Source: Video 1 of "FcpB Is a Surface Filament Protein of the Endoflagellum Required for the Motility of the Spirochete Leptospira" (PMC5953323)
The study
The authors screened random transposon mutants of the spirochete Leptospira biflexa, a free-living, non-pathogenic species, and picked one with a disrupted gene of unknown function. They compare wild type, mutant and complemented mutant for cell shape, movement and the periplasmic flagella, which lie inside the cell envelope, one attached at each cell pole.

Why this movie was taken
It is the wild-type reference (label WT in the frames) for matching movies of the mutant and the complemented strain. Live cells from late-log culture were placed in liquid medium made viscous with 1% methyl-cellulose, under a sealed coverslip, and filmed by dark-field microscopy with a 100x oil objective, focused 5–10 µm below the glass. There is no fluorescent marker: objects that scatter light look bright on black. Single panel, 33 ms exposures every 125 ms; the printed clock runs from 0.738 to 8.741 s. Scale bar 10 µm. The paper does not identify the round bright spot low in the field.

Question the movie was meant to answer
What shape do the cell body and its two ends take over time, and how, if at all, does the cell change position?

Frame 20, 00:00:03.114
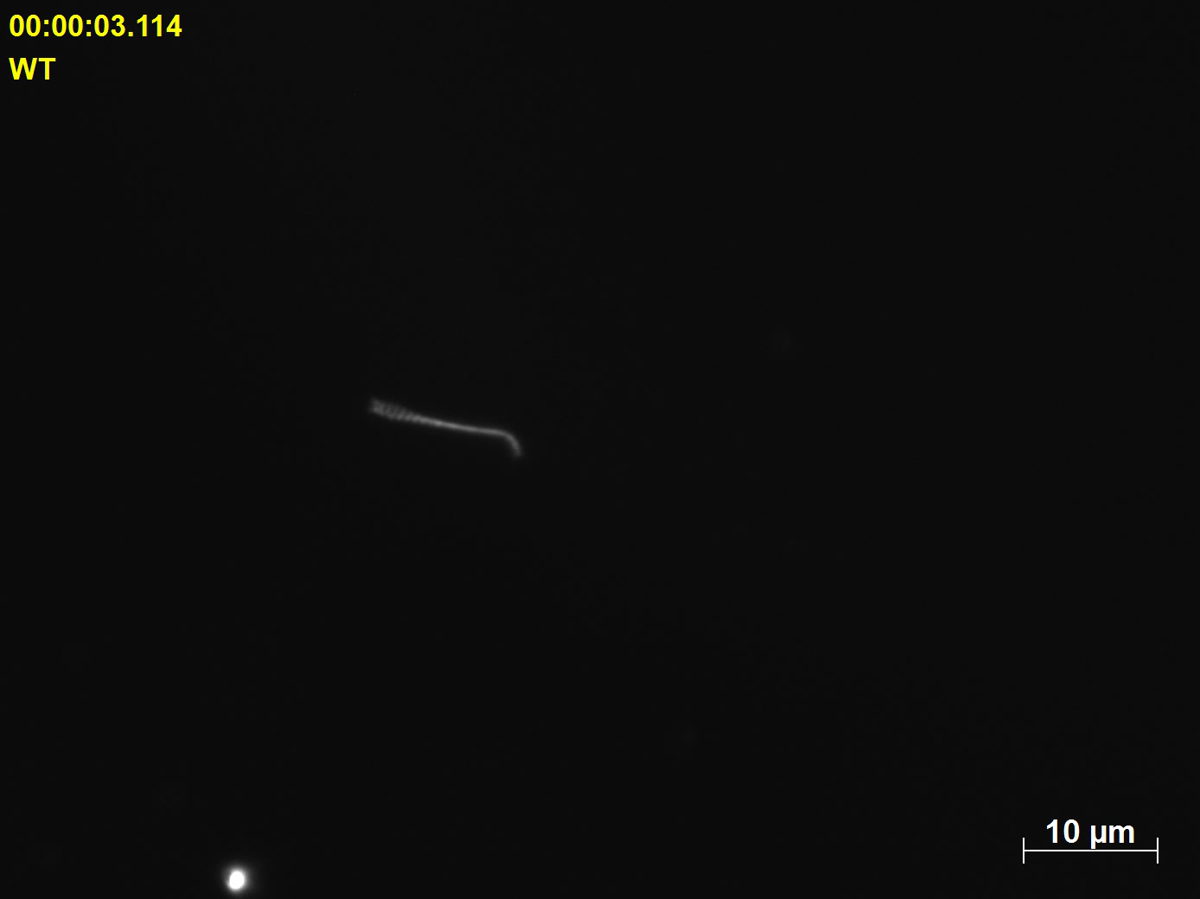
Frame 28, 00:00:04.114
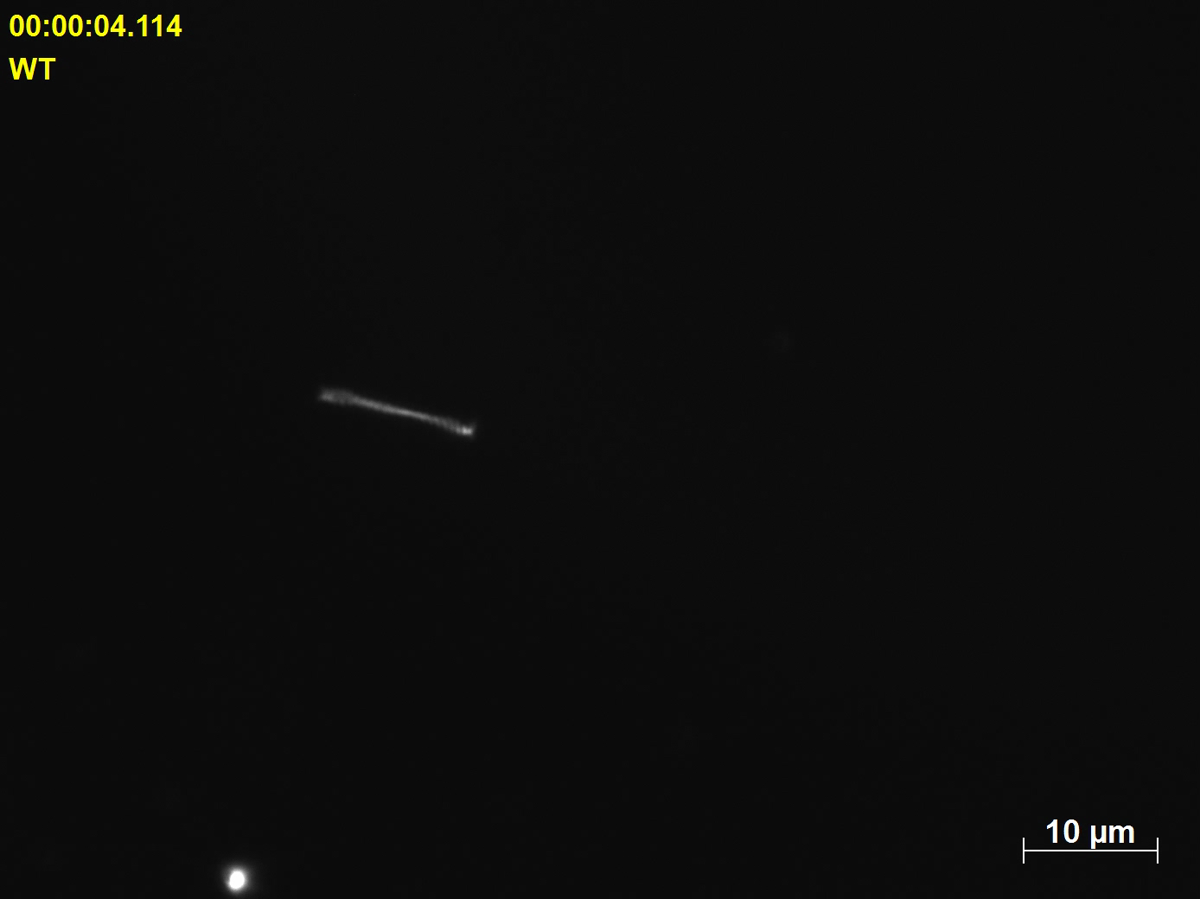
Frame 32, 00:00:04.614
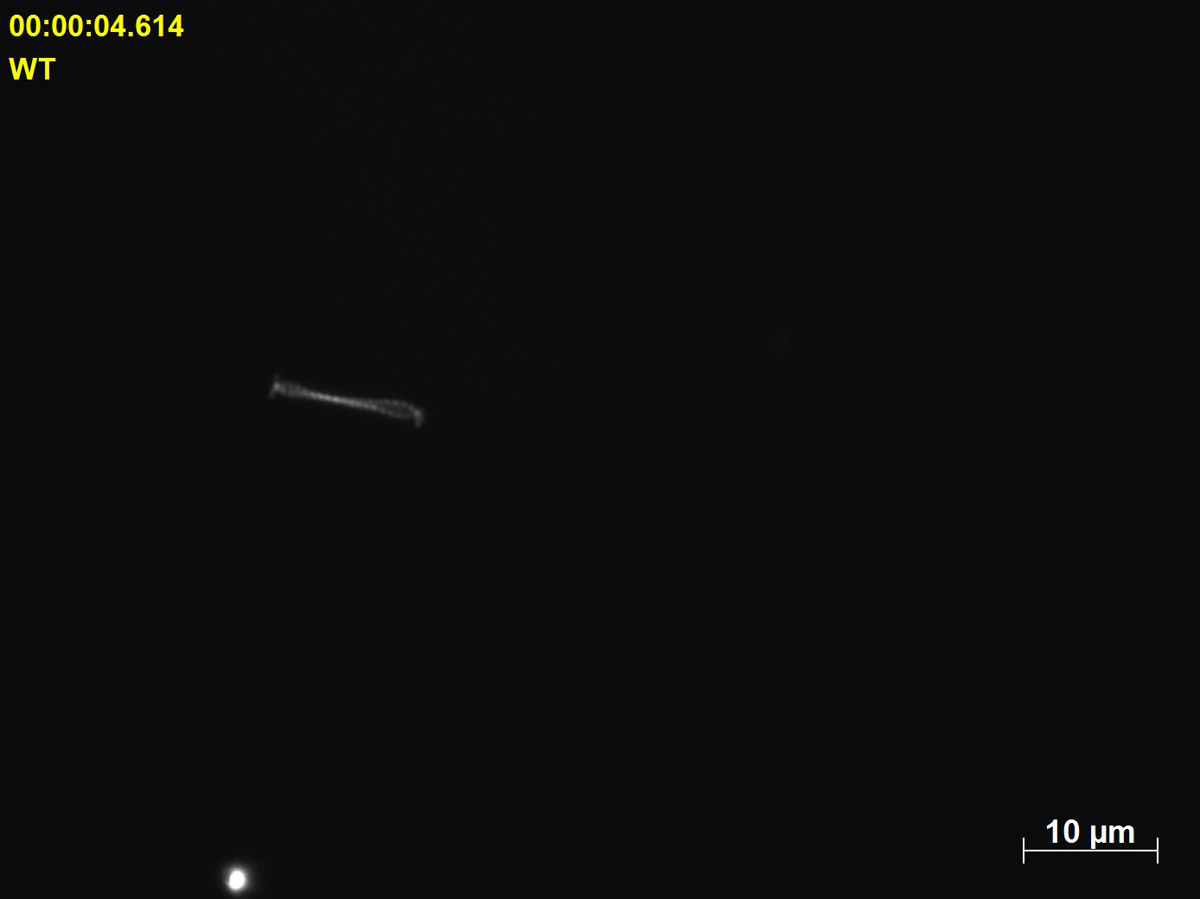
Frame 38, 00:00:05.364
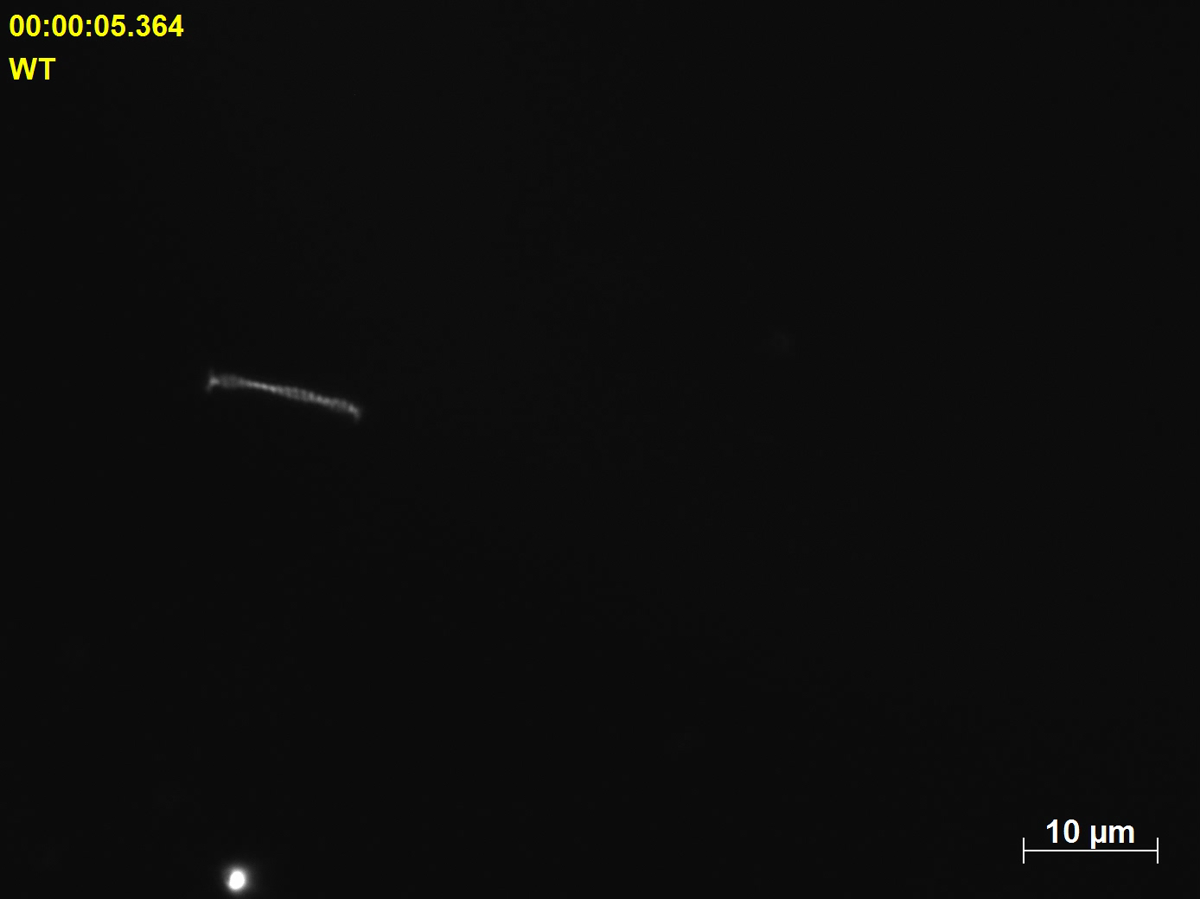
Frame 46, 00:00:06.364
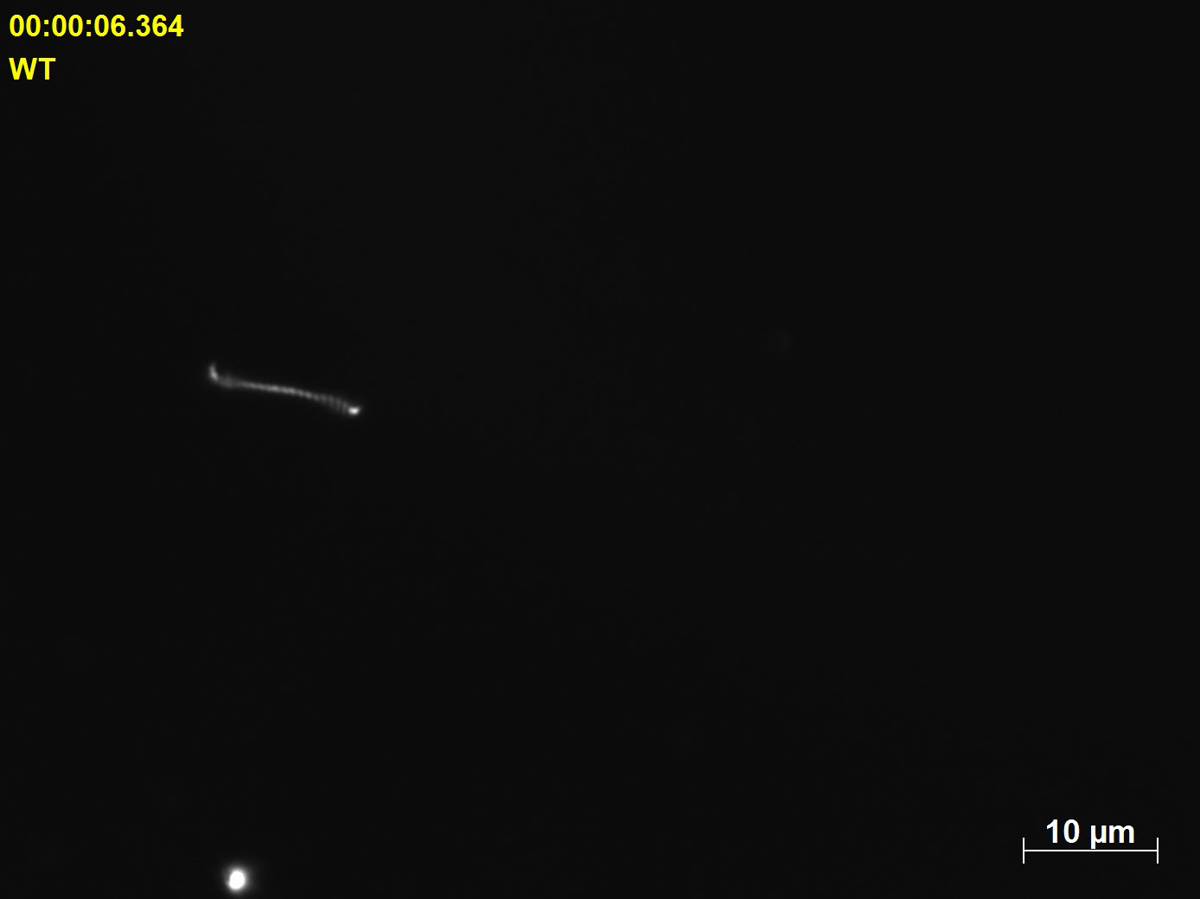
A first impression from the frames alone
The trailing hook looks frozen and smooth while the body blurs and the cell swims fast. During travel at roughly 9-13 µm/s the trailing hook is at times a single sharp crook, although the midsection has lost its beads and the leading end is smeared (3.114, 5.239, 8.741; a sharp hook also at 4.489). Beads are faint or absent in the hook itself. In other run frames the same end is a wide flare with transverse bands (2.989, 4.364, 5.364). One reading is that motor rotation is shared between two outlets. In one, the cylinder spins inside a nearly stationary hook, like a flexible cable; in the other, the hook gyrates while the cylinder rolls less. The two appearances are seen; the shared-torque reading is inferred. It would explain why flare width tracks speed poorly while bead blur tracks it better. The smooth hooks shown bend to the same side, so a viewing-angle effect is possible.

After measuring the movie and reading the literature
Sharp trailing hook on a fast swimming spirochete
While one corkscrew bacterium swims, its rear end is sometimes a crisp hook although the turns of its body are blurred out, but a crisp hook in one short exposure does not prove a still hook, and a cell of a second strain swims as fast with both hook and body turns crisp, so the pictures do not show that motor rotation is shared between the two.

The decisive test, measuring how fast hook and body turn, cannot be run: frames are 125 ms apart. My substitute, a rendered planar hook, failed as a measuring tool. Its width does not respond even to a full turn and it never makes the broad flares seen in the movie. I therefore give no gyration rate.

A swimming Leptospira has a spiral at its front and a hook at its rear, both turning, while the corkscrew body rolls between them. The first reader saw a crisp rear hook with a blurred body and proposed that motor rotation goes either into the body or into the hook.

The picture is real in this one cell. In 5 of 21 run frames (20, 31, 34, 37, 65) the rear end is about as narrow as the midbody, beads are nearly gone and the front is smeared; the front is narrow in 0 of 21. Hooks appear on both sides, and speeds were 6-14 µm/s. One borderline run frame, 25, kept clear beads and was excluded.

The explanation does not follow. First, crisp does not prove still: by eye, a rendered side-on hook still looks like one crook after sweeping 150 degrees. The flares show the real end is three-dimensional or changes form; I cannot tell which.

Second, bead blur is not a gauge of roll. A corkscrew advancing one pitch per turn leaves its beads standing still. In 11 sustained run frames of the complemented cell, bead contrast is 0.98 of rest, although translation alone would leave 0.66. In 12 wild-type frames it is 0.32, below the 0.60 expected from translation. I infer that the first cell hardly slips and the second does. This is two cells with different focus, not a strain difference.

Third, the predicted trade-off is weak. Narrower tails go with weaker beads at rho 0.49 (p 0.026), partial on brightness 0.62, but 0.41 (p 0.066) in a cleaner window, 0.30 (p 0.24) in focus, and -0.11 (p 0.61) in the in-focus complemented cell, where 14 of 14 sharp-hook run frames keep their beads. Sharp rear ends also occur in 15 of 35 near-stationary wild-type frames, mostly with visible beads, which meets the reader's own refuter.

The source paper already describes the spiral-front, hook-rear form and a counter-torque role for the hook. Reviews report distinct rates for body and ends, correlated body and hook speeds, and up to a full pitch per turn in methylcellulose. What is left is a practical hint: bead contrast in one exposure may separate slipping from non-slipping swimmers.

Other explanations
Shares are exclusive and add with the 75% above (8% left for anything else).
1. Shared motor torque (cylinder spins in a nearly still hook, or hook swings and cylinder rolls less), about 7%. FOR: in WT runs narrower trailing ends go with weaker beads, rho 0.49, p 0.026; partial on midbody brightness 0.62. AGAINST: with a cleaner midbody window 0.41 (p 0.066, circular-shift p 0.10); frames up to 48: 0.30 (p 0.24, shift p 0.31); sharp vs flare Mann-Whitney p 0.21; Video 3 in focus -0.11 (p 0.61), with sharp hooks and full bead contrast together. Untested: actual rates.
2. Motion blur by translation plus focus loss only, about 10%. FOR: the leading end and beads do fade with focus after about frame 53, and Video 3's out-of-focus late frames also lose beads. AGAINST: restricted to in-focus sustained runs the WT loss (0.32) exceeds translation (0.60), and Video 3 keeps 0.98 at the same speeds.
Not a separate rival but unresolved inside the best explanation: whether the broad trailing frames are a spiral form or a 3D hook seen from another side. The inward flares and two strands (frames 30, 32) favour one of these over a planar hook; frames 26-33 keep moving, which speaks against a full switch to the symmetric spiral-spiral form.
Rejected: a hook without helix. Beads are visible in WT hooks at rest and Video 3 hooks in runs.

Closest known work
Nearest: PMC7225975 (opened by passage), review: bent ends gyrate counter-clockwise while the cylinder turns clockwise; 'correlative speed variation between the protoplasmic cylinder and the hook end was observed', suggesting communication among three rotating parts. Same: roll and hook gyration are separate and coupled. Differs: relies on cited rate measurements; does not describe a crisp hook with a blurred body.
PMC8837006 (opened by passage), review: cylinder about 100 Hz, spiral end about 50 Hz; advance per turn about 30% of pitch in water, up to 100% in methylcellulose. Same: covers the near no-slip Video 3 cell. Differs: no single-frame bead test.
PMC7434897 (opened by passage): spiral front, hook rear propel the cell.
PMC13144727 (opened by passage): hook shape from flagellar stiffness; thrust from cylinder rotation plus end gyration.
PMC5892894 (opened by passage): pitch about 0.6 µm, matching 0.59.
PMC7065911 (opened, no matching passage).
Primary papers (Goldstein and Charon 1988/1990; Nakamura; Takabe 2017) did not come up in the searches and were not read, so they may hold more.
Left as new: only a practical reading of bead contrast as a slip indicator, in two cells; no new biology.

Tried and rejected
Tip width from a vertical cut (a check crashed): inflated by steep hooks. Sweep angle fitted to vertical tip profiles: ranges too broad, often 60-200 degrees. Planar-hook simulations (and tip-only metric in 39): the width metric does not respond even to a full turn and never gives the observed flares, so my earlier limit of about 13-15 Hz on hook gyration is withdrawn. Tip-only peak ratio: 0.56-0.86 in sharp frames but 0.32-1.55 in flares and 0.61-1.13 in rest hooks, not discriminating. Mutant bead period sat at the band edge; band widened. Frame-to-frame hook phase tracking not attempted because of aliasing.

